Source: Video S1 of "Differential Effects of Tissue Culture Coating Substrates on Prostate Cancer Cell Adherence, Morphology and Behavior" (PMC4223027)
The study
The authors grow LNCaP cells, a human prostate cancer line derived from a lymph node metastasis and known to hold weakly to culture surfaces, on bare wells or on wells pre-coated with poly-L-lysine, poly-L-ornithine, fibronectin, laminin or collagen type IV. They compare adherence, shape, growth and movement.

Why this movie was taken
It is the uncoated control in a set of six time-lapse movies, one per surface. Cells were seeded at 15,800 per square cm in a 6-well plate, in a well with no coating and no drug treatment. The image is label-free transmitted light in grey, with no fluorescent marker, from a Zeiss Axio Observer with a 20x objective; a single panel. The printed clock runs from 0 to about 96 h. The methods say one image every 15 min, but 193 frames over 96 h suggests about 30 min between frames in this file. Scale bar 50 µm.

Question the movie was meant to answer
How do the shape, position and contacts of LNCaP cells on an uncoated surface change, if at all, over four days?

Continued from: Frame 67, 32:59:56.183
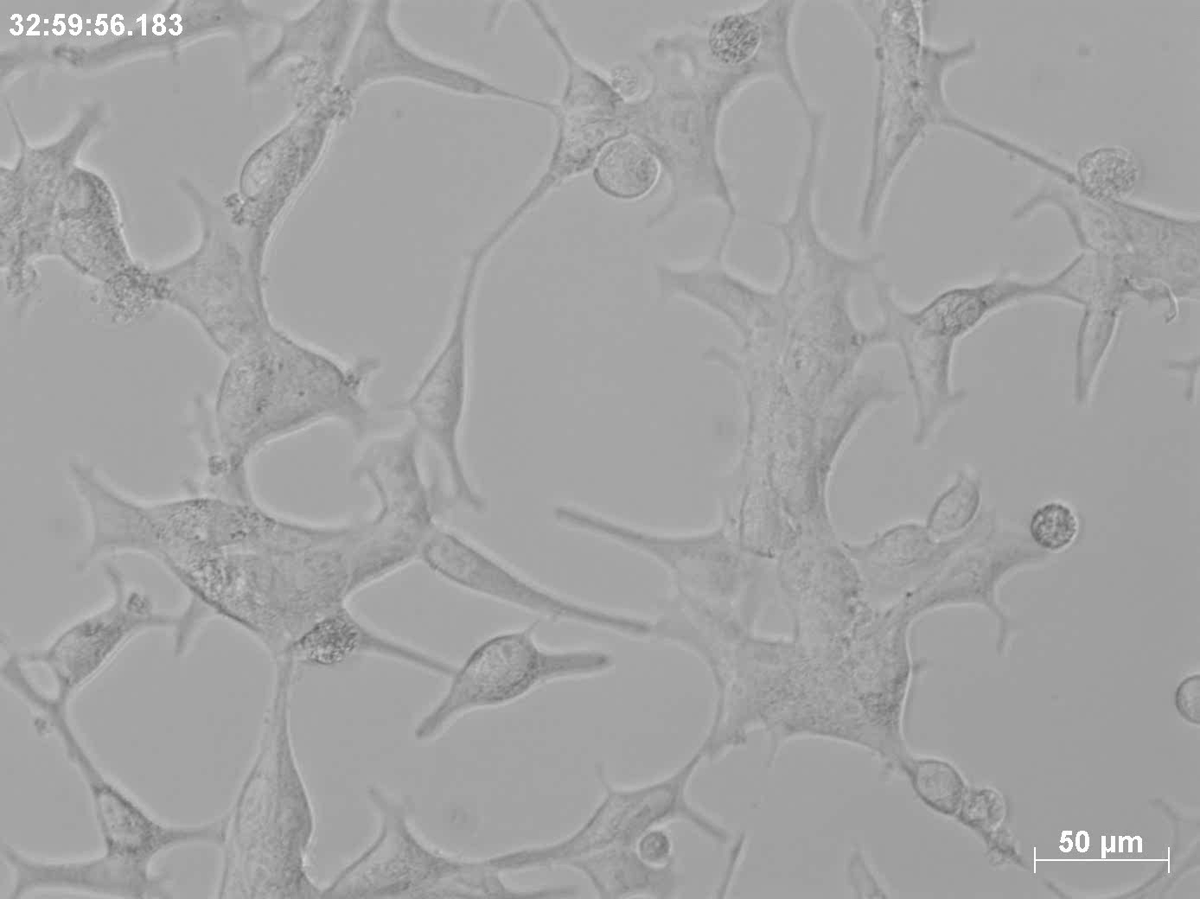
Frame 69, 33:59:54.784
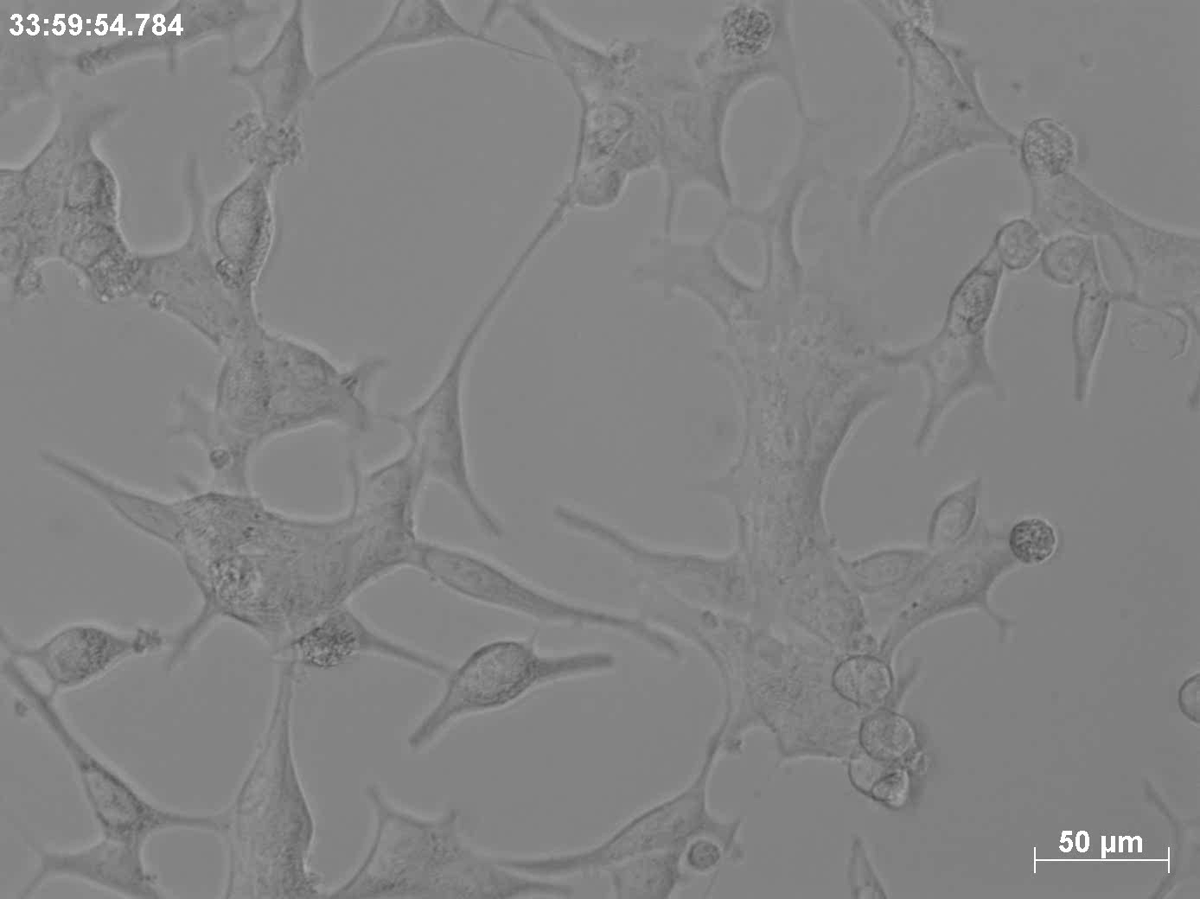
The LNCaP cells are dividing without leaving their network. The clear sphere in the upper-centre node becomes two smaller round cells by 33.5 h, which are starting to flatten by 34 h, supporting the mitotic reading of its rounding. At the upper right, a spread cell between the spindle and the sheet rounds to about 24 µm by 33.5 h, and by 34 h two spheres of about 17 µm sit there, each still touching a neighbour. Such shape changes suggest focal adhesions loosening and cortical tension rising at mitosis, while neighbour contacts keep the daughters in place. A cell at the edge of the right-centre sheet probably does the same.

That last rounding coincides with the trailing chain below the sheet being drawn in by tens of micrometres within half an hour, perhaps by contraction after its anchors gave way. The upper-right cell also shortens its long process and closes up to the sheet, while the granular ball shifts along undivided. The rebuilt bridge holds.

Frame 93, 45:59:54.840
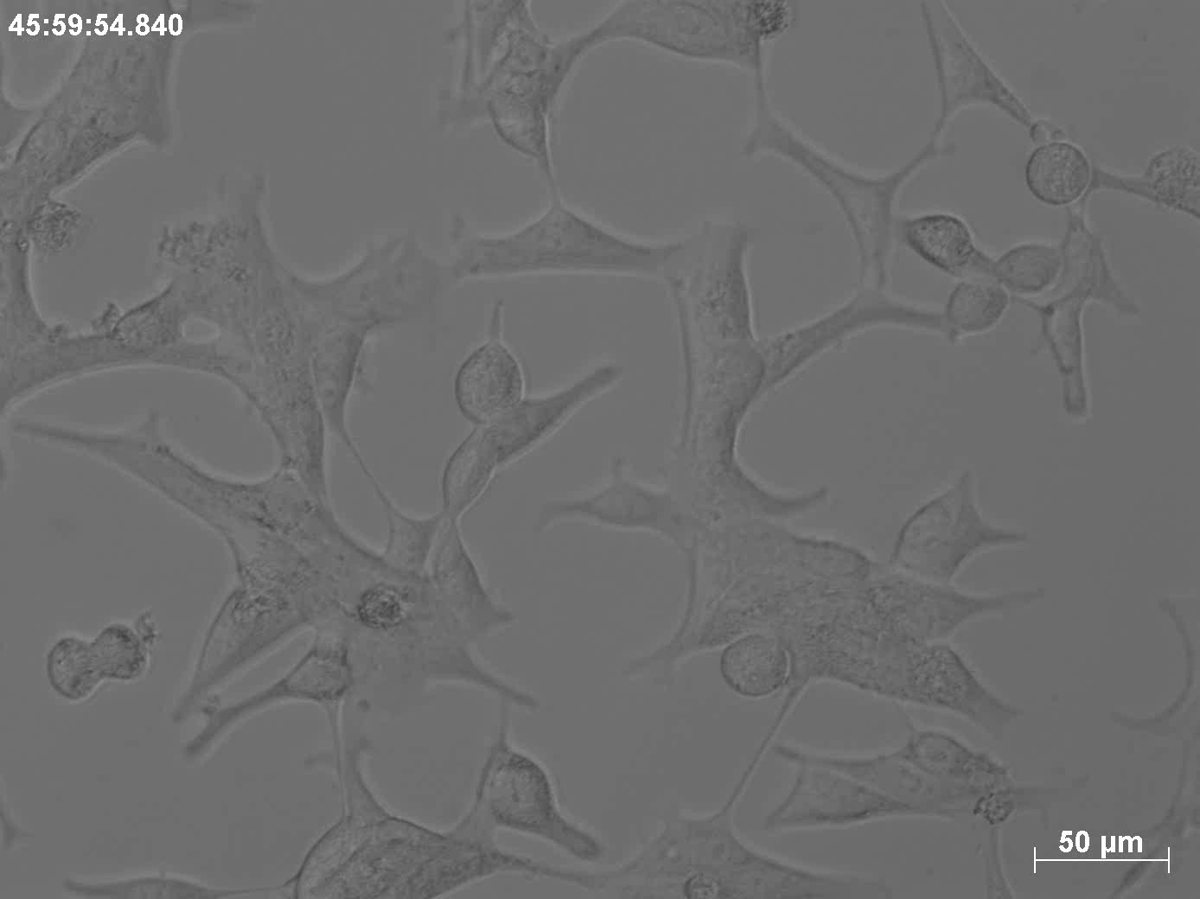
The LNCaP cells keep merging into larger multicellular bands while dividing in place, and division itself now breaks a bridge. The rebuilt bridge parts by 35 h and rejoins by about 40 h. At 44.5 h the spindle that forms it lets go at both ends and rounds to about 28 µm, becoming two adjoining cells by 45.5 h. The gap is open at 46 h. A link one cell wide therefore seems to last only until that cell enters mitosis, when focal adhesions are known to disassemble in other cells (PMC9106588). A triangular cell meanwhile links the upper-centre node to the right column.

The lower-left node and the chain above it close the oval gap between them after 40 h. By 46 h they form one diagonal sheet, probably drawn together by junctions and actomyosin tension. Large spheres on that chain at 40 h are flat by 44 h.

An isolated lower-left spindle keeps its processes until 45 h, rounds to about 26 µm at 45.5 h and is two joined spheres at 46 h, most likely late cytokinesis. It still carries its clump, so ragged edges need not mean injury. The granular ball is compact and undivided on the sheet.

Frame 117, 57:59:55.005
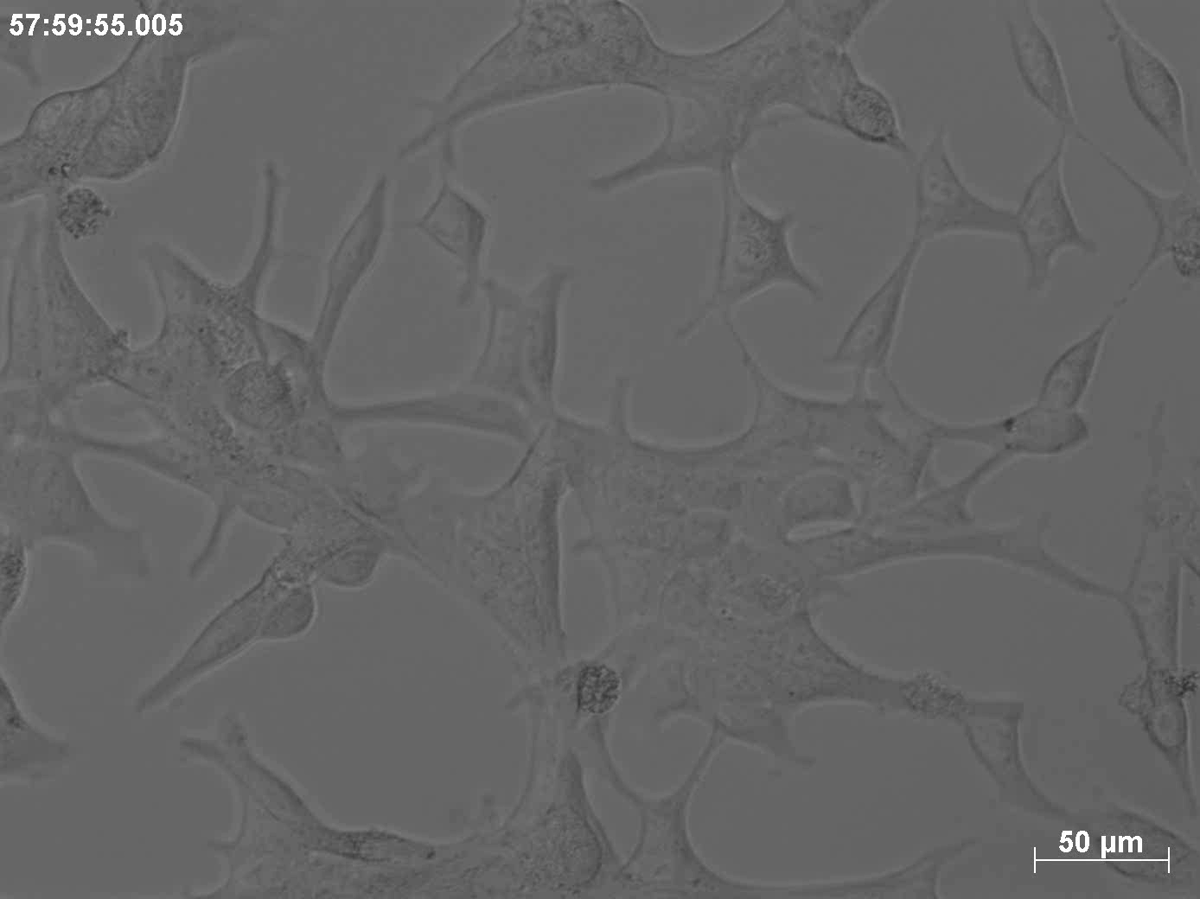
The LNCaP cells close the gap between their two main nodes by spreading the sheets themselves, where earlier thin bridges failed. Both sheets push fingers and thin lamellae into the gap from 48 h, overlap at about 51–52 h and are continuous by about 53 h. Broad lamellae probably give more contact for junctions to mature, but the seam is not secure: a slit opens along it at 56.5 h and is about 60 µm long by 58 h, while contacts above and below it hold. The granular ball travels about 70 µm toward the seam by 54 h, undivided, then nearly stops, so it is probably a passive passenger reporting the sheet's movement.

Other links are lost. A cell in the right column rounds to about 25 µm at 49–49.5 h and flattens into the sheet below by 50 h, leaving the column as a thin strand that is still stretched at 58 h. A wide gap opens beneath the lower-left sheet, consistent with tension and migration redistributing cells.

Division continues. A spindle above the seam is a sphere at 55.5 h and two spheres of about 18 µm at 56 h, just before the slit opens beside them. The isolated lower-left pair leaves the field by 50 h.

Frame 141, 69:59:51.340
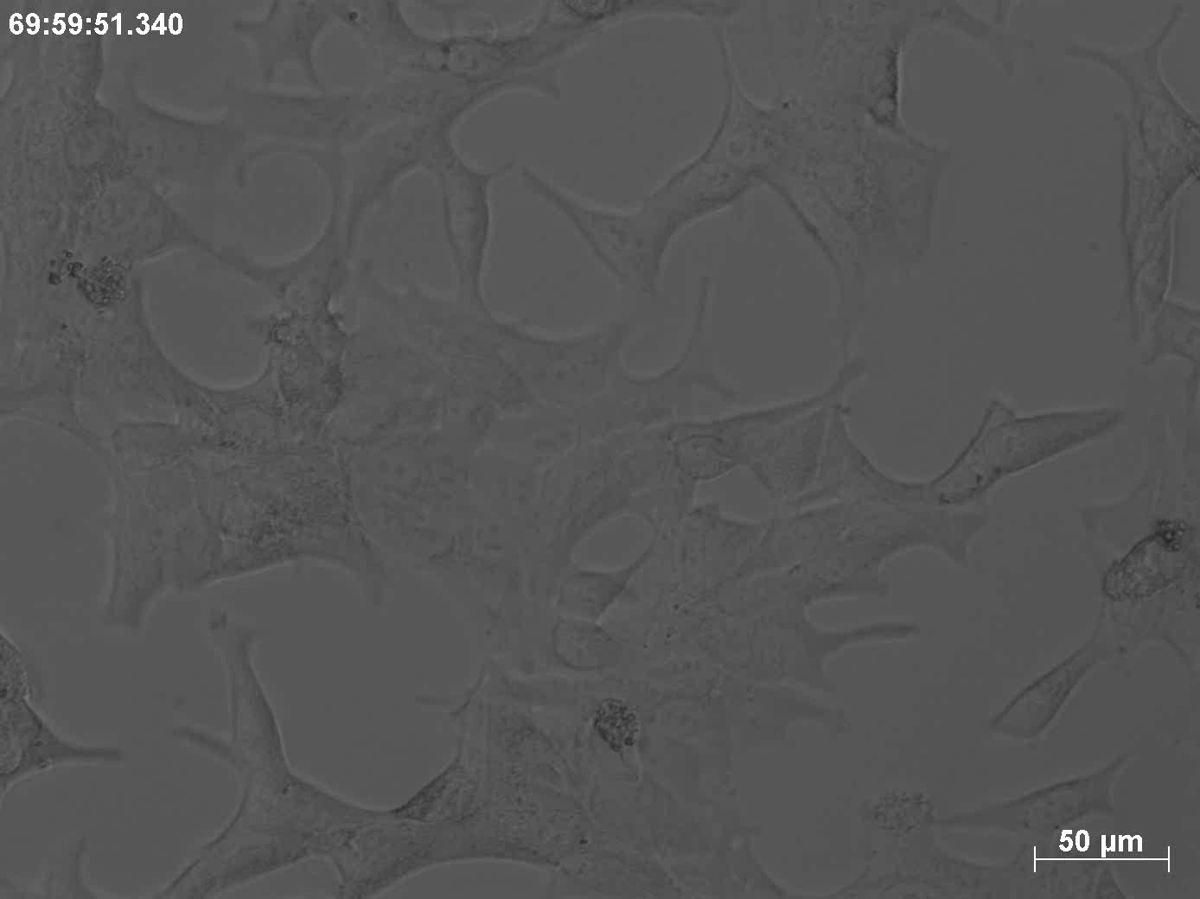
The LNCaP cells are turning the joined nodes into one thin, spread sheet threaded with rounded openings. The seam between the nodes nearly works loose but does not part: its slit widens into a lobed opening about 35 µm across by 60 h while cells above and below stay in contact, then shrinks as cells spread in, leaving a gap of about 30 by 20 µm at 70 h. A lens-shaped cell in that gap rounds at 68.5 h and is two spheres at 69 h. At the left, a cell projecting from the sheet becomes a spindle by 62 h, touches the upper-left group by 66 h and flattens into a bridge by 67–68 h. Smooth concave margins suggest tension across adherent cells. Faint borders fit flattening, though weaker contrast may exaggerate it.

The sparse upper-right network has largely cleared by 62 h, its cells probably moving into neighbouring groups or out of view. Beside the central sheet, paired round cells at 64 h have flattened by 66 h, consistent with division.

By contrast, a round cell on the left node stays undivided for about 12 h beside granular material, which argues against mitosis. The central granular ball shifts only about 15 µm and remains compact.

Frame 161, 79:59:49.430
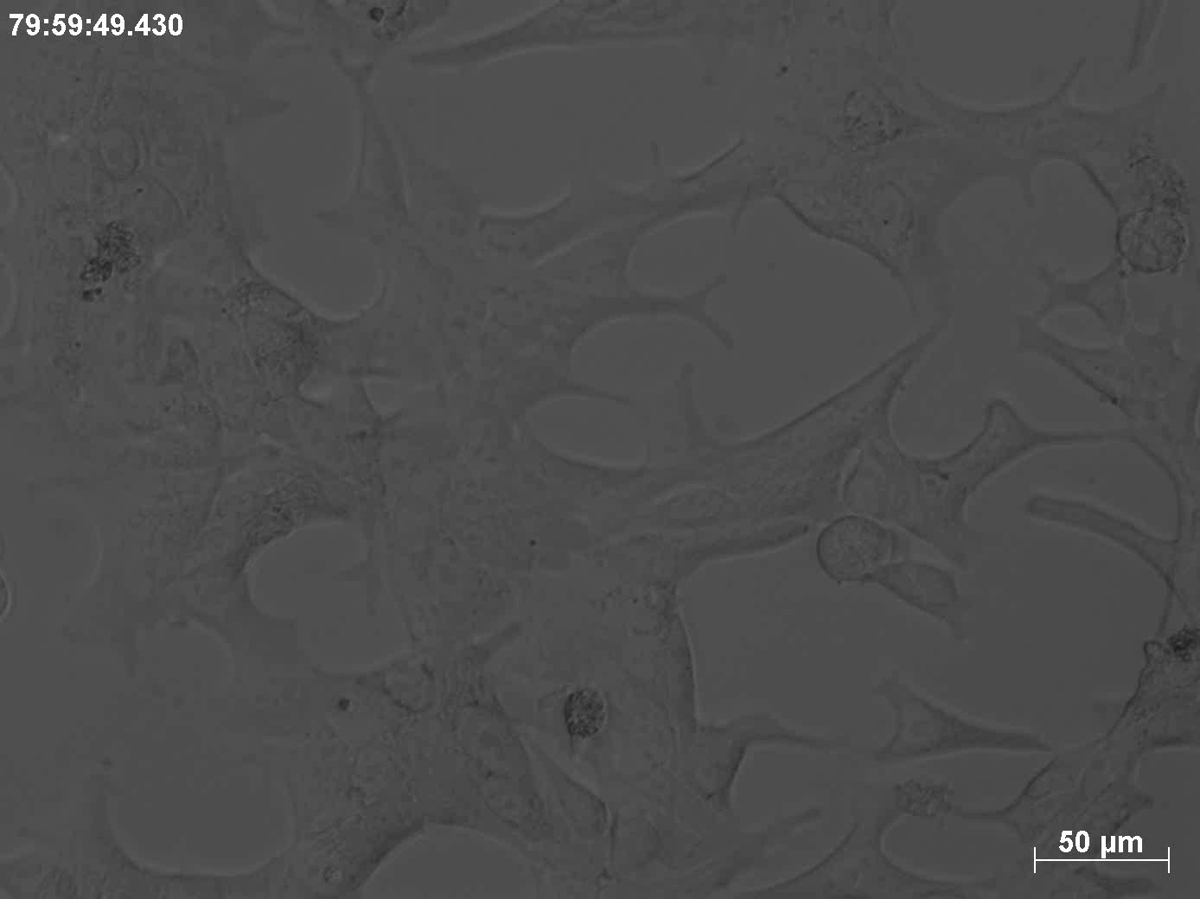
The LNCaP cells now close the gap beneath the lower-left sheet, and division supplies part of the bridge. A spindle on the far side stays tied to the cells below by a thin thread to 74 h. The cell at its base then rounds, and by 75.5 h has become two elongated cells strung in line beneath the spindle. The chain reaches the sheet by about 76 h and flattens from 77.5 h. Cells from the lower right also spread in, fastest between 76.5 and 78.5 h, leaving a small smooth pocket at 80 h. The granular ball moves about 30 µm the same way in those two hours, again probably carried as a passenger.

Spreading on one side costs cover on the other: the sheet loses its finger-like processes and pulls back to a sharp margin beside a wider right-hand opening, as expected if tension and migration redistribute cells. The joined sheets stay connected.

Several cells, about 25 µm across, are round at 75 h. At least two give clear paired daughters by 76 h, and all are flat by about 77 h. A granular upper-right sphere instead stays round and undivided for at least 3.5 h, so slow mitosis, arrest or injury are all possible.

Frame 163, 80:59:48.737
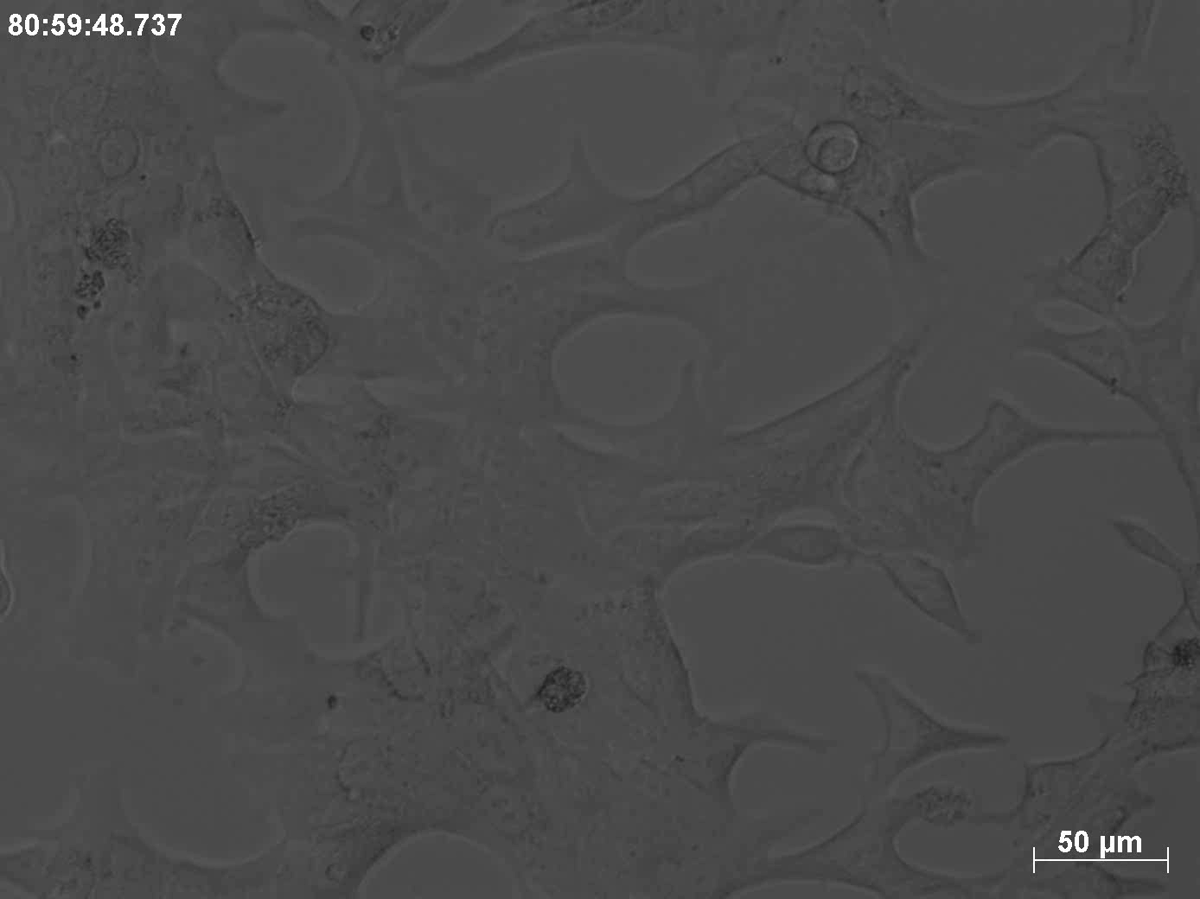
Rounded LNCaP cells return to flat shapes within half an hour while keeping neighbour contacts, as expected when focal adhesions re-form after mitosis. The granular upper-right sphere, about 27 µm across at 80 h, is replaced by two smaller adjoining bodies at 80.5 h, and both have flattened by 81 h. Of the possibilities left open at 80 h, a slow division is therefore most likely. A similar sphere at the edge of the central sheet flattens into a lens-shaped cell along the margin by 80.5 h; the spindle beside it was already there, so no second daughter is clear and it may simply have respread.

At the upper centre-right, a new sphere of about 28 µm at 80.5 h gives way to a refractile ring-within-ring of about 20 µm. Division with one daughter out of focus, vacuolation or death are all possible.

A slit-like opening in the central sheet nearly closes after 80.5 h, probably by lamellar spreading, while a right-hand process retracts to a spindle. Spreading and withdrawal remain balanced.

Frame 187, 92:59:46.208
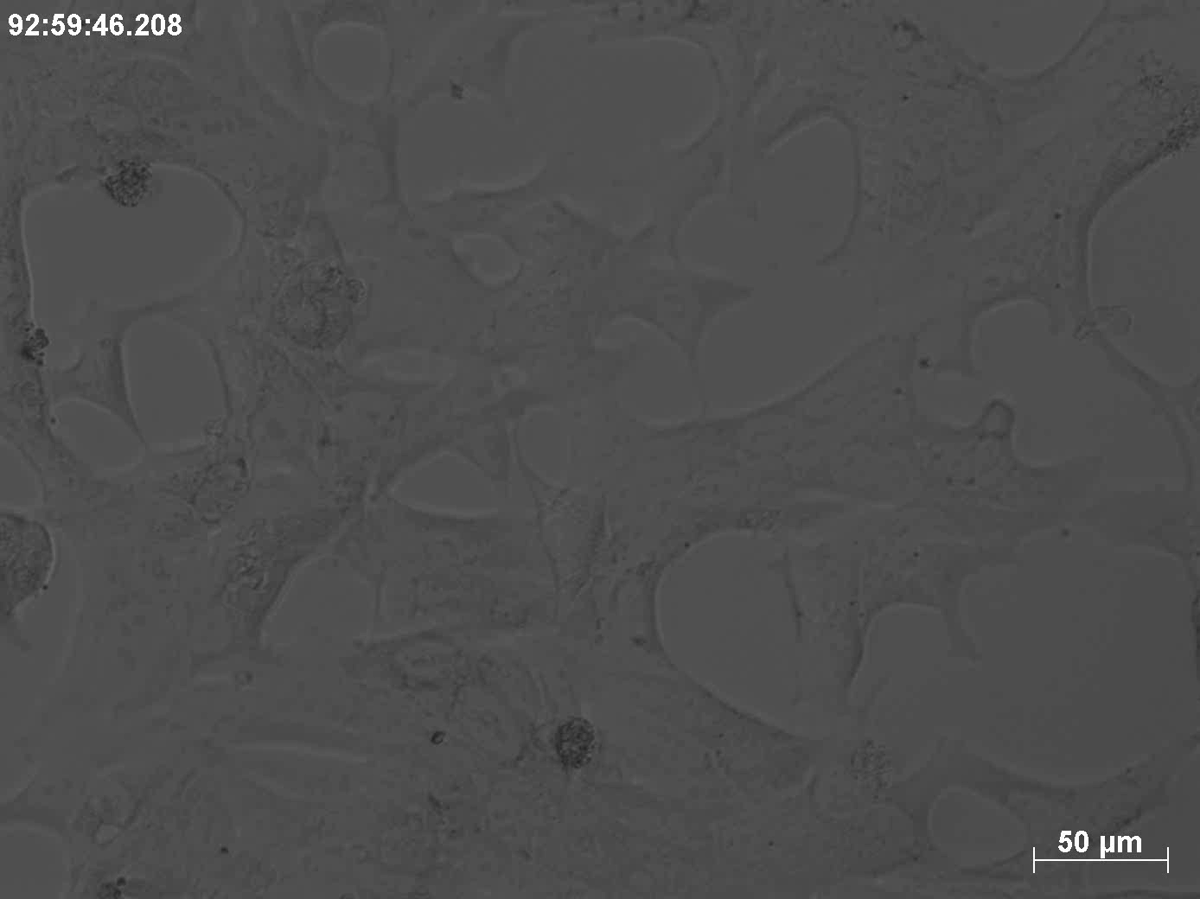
The LNCaP sheet now tears as well as spreads, and several tears sit beside cells that are rounding up. On the left it is continuous at 90 h, yet by 90.5 h a smooth-edged opening of about 45 µm lies against a cell rounding on its lower margin. That cell is a 27 µm sphere at 91 h, two spheres at 91.5 h and thin flat cells partitioning the opening from 92 h, when it is about 80 µm across. Two granular clumps carried apart end on its margins. The gap beneath the lower-left sheet likewise widens at 83 h as a cell in its partition rounds, pinching into a dumbbell at 83.5 h. Mitotic loosening of adhesion probably lets sheet tension pull the cells apart, though a tear could also prompt rounding.

On the right, spreading dominates. Cells extend into the wide opening, meet neighbours and enclose rounded gaps by 89 h. The old join region remains bridged.

The ring-within-ring cell has flattened by 81.5 h, so death is unlikely; another rounded cell nearby looks the same at 84.5 h and is flattening by 85 h. A dark granular body at the left edge persists for about 10 h, and a granular cell nearby becomes thick without dividing, so injury or arrest is possible.

